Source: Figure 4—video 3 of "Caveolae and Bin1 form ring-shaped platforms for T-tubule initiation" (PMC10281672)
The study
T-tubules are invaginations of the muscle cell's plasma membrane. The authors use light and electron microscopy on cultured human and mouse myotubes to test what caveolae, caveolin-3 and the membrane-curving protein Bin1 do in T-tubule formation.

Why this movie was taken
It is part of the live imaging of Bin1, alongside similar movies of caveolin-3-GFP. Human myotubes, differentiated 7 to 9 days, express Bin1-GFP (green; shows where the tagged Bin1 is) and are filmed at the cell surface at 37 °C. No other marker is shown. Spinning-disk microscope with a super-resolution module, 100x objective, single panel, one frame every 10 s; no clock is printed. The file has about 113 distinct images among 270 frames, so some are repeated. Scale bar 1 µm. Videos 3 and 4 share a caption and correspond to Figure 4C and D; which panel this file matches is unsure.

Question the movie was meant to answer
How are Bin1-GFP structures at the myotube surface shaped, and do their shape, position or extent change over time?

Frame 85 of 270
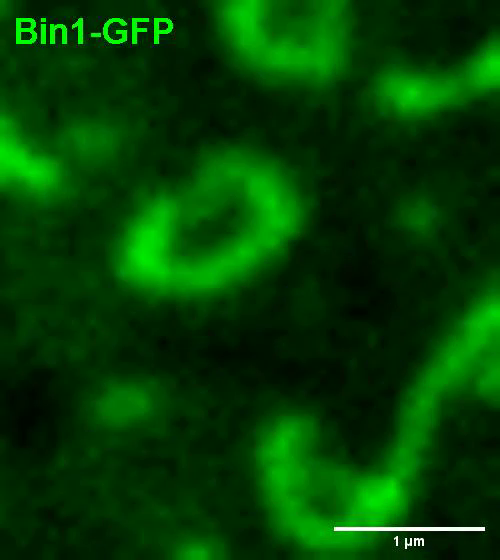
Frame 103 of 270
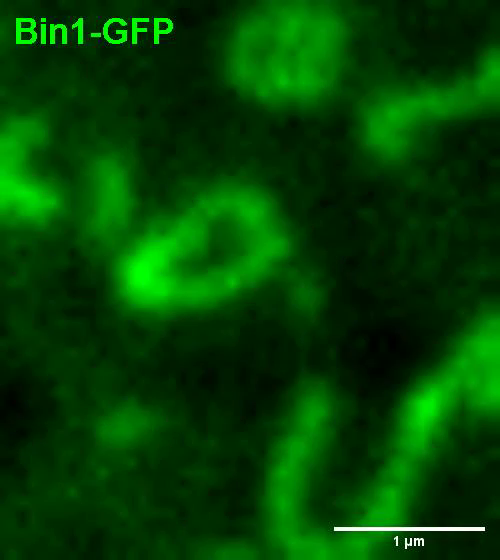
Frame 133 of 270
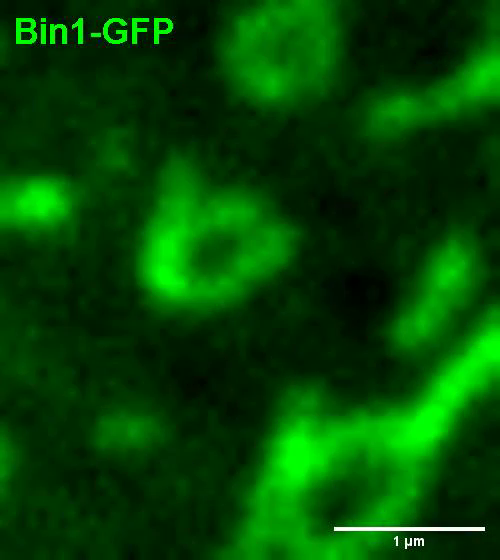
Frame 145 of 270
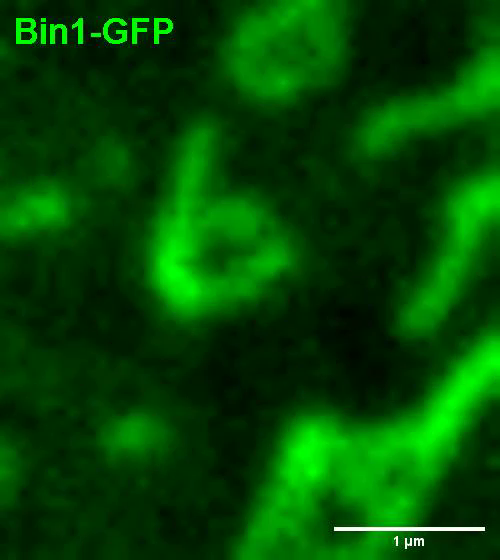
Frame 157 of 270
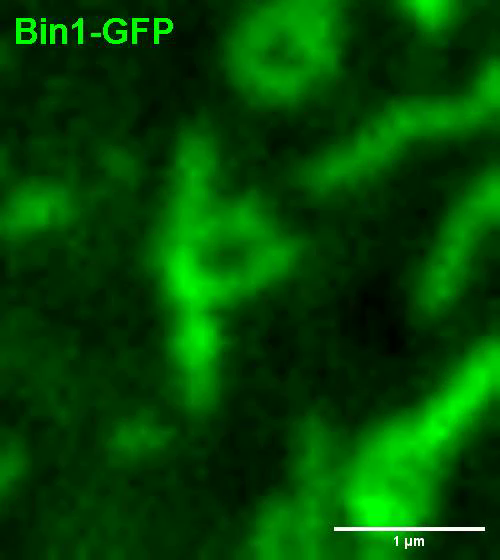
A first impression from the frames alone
The ring's first two tubules emerge in line from its closure seam, as if the two ends of the original tubule slid past each other. Seen: the C closes with a Bin1-rich seam on one side. The first prong (frames 129-145) and the second (frame 152) both leave from that thick side, in opposite directions and almost collinear, with the ring left on their flank. Inference: if each end of the C kept extending along its own tangent past the other, it would produce these positions and this alignment. The structure would then be a looped tubule with two growing free tips, not a closed ring nucleating new tubules. This alternative to the platform reading also fits the late opening of the loop and the gain in total Bin1, since growing tips would add coat. The third process (frame 167) arises at the opposite corner and is not explained by it.

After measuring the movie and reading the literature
Two tubules grow opposite ways from bright ring wall
In the one ring followed, a curved strand of the membrane-bending protein Bin1 closes, one wall becomes about twice as bright as the rest, and within about 100 seconds two tubules have left opposite ends of that wall nearly in a straight line; whether they are the strand's own two ends sliding past each other is untested.

Untested first. One ring in one movie shows this; of three other live movies only one was testable, and it did not repeat it. No 3D, EM or bleaching data exist for this ring, and I did not model the optics of an overlap. The cause is therefore open.

What is seen. The movie holds 45 distinct images, 10 s apart. A C-shaped Bin1-GFP strand hooks at its lower end (frame 80) and is bridged into a ring by frame 86. One wall then brightens from 1.1 times the lower wall to 1.4, 1.8 and 2.1 times in 30 s, and is near 1.7 at frames 110 to 146, while the other wall is flat. Some pixels saturate, so the peaks are minima. A tubule leaves the upper end of this wall from frames 128-134, and a second leaves the lower end between frames 146 and 152. In three successive images they are collinear within about 4°.

One correction. The bright wall is not where the ends met. The gap lay at 135-165°; the new bridge is the dimmest part of the ring (0.57), and the bright wall, at 195°, is the hooked arm of one end.

Did two ends slide past each other? The doubling, the later drop and the opposed exits are as predicted. But both ends would have to run the whole shared wall, so it should equal the sum of the prongs, 58.5 units at frames 158 and 170; it measures 38-41 there, though 45 against 52 at frame 182. The upper stem is near the single-tubule level and the doubled signal sits in a spot about 0.2 µm long at the lower junction. The bridge is dimmer than one tubule when it should feed the overlap. The wall is only slightly longer than the blur, so this weighs against sliding without excluding it.

I favour one wall gaining Bin1 and a stem extending from both its ends, at only about 50%. Against it too: the wall dimmed before the first lasting tubule, and in the second Bin1 movie the brightest spot wandered and did not steadily mark the exit. A tubule lying against the ring, or a wall tilting into focus, remain possible.

Source paper. Figure 4D shows this ring with arrows on both tubules. The text reports bright Cav3 spots at later tubule sites and several tubules per ring, but not, where I read, closure geometry or alignment; my searches found no such report. What is left as new is small: a Bin1-rich wall and two aligned exits in one ring.

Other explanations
(a) First reader's sliding ends (about 14%). For: doubling to 1.8-2.1x at closure; a later drop, as predicted; broader wall; opposed, collinear, tangential prongs; prong 1 at the hook-tip end; at k30 the wall (45.3) is close to prong1+prong2 (51.8). Against: the bridge feeding the overlap is dimmer than a single wall at k14-15 (0.57-0.89); if both ends pass and emerge, both must span the whole wall between junctions, which should equal prong1+prong2, 58.5 at k26 and k28, but measures 38.3 and 40.9; the upper stem (y 212-239) peaks at 124-137 (k26) and 127-158 (k28) against about 118 in prong 1, the 190-205 peak being confined to about 0.2 µm at the lower junction; the wall dropped before any lasting prong. The wall is about 0.4 µm long against a 0.25-0.29 µm line width, so this test is weak, not decisive. (b) Focus or axial motion (about 15%): one wall tilting or folding into the plane; single plane, not excludable; the lower wall stays at 24-26 while the left doubles. (c) A separate tubule comes to lie against the ring, giving a straight stem plus a D-shaped loop (about 15%): neighbours do this (a tubule at upper right joins the opposite corner at frames 164-170) and a separate rod sits upper left of the ring at frame 104. (d) Display artefact alone (under 5%): saturation affects k15-17 and k20, but k14, k18, k19 and k23 with 0-1 saturated pixels show the same side bright.

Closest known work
PMC10281672 (source, opened): nearest. Same ring and both tubules in Figure 4D; same idea that local accumulation on a ring precedes a tubule, shown live for Cav3. Left as new: in this one ring, about twofold Bin1 on one wall after closure and two collinear exits from that wall. PMC10281668 (eLife Insight, opened): Cav3 accumulation at tubule sites; no ring closure. PMC3995651, PMC7949082, PMC9181712, PMC10873525, PMC4614383, PMC4750063 (seen in search only, not opened): Bin1 and BAR-protein tubulation; nothing in titles or openings on tubule ends passing each other.

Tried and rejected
A drift estimate from the lower-left spot was contaminated by neighbouring tubules, so movement is not drift-corrected. A first seam script failed and was rerun. Axis fits for the lower prong at k21-24 picked up background before prong 2 existed and are ignored. The lateral offset between prong axes (9-36 px) would suit two crossing tubules but also a bowed stem; not used. A mass balance (left zone -22, above plus below about +28, k17 to k28) looks like sliding but most of the loss precedes prong 2, the ring shifts right, and prong 1 leaves the box. The third process is partly contact with a neighbouring tubule. Late opening as support for sliding: the ring is already dim at 30° (0.64-0.82) in most images from frame 122, before prong 1 and far from the bright wall.

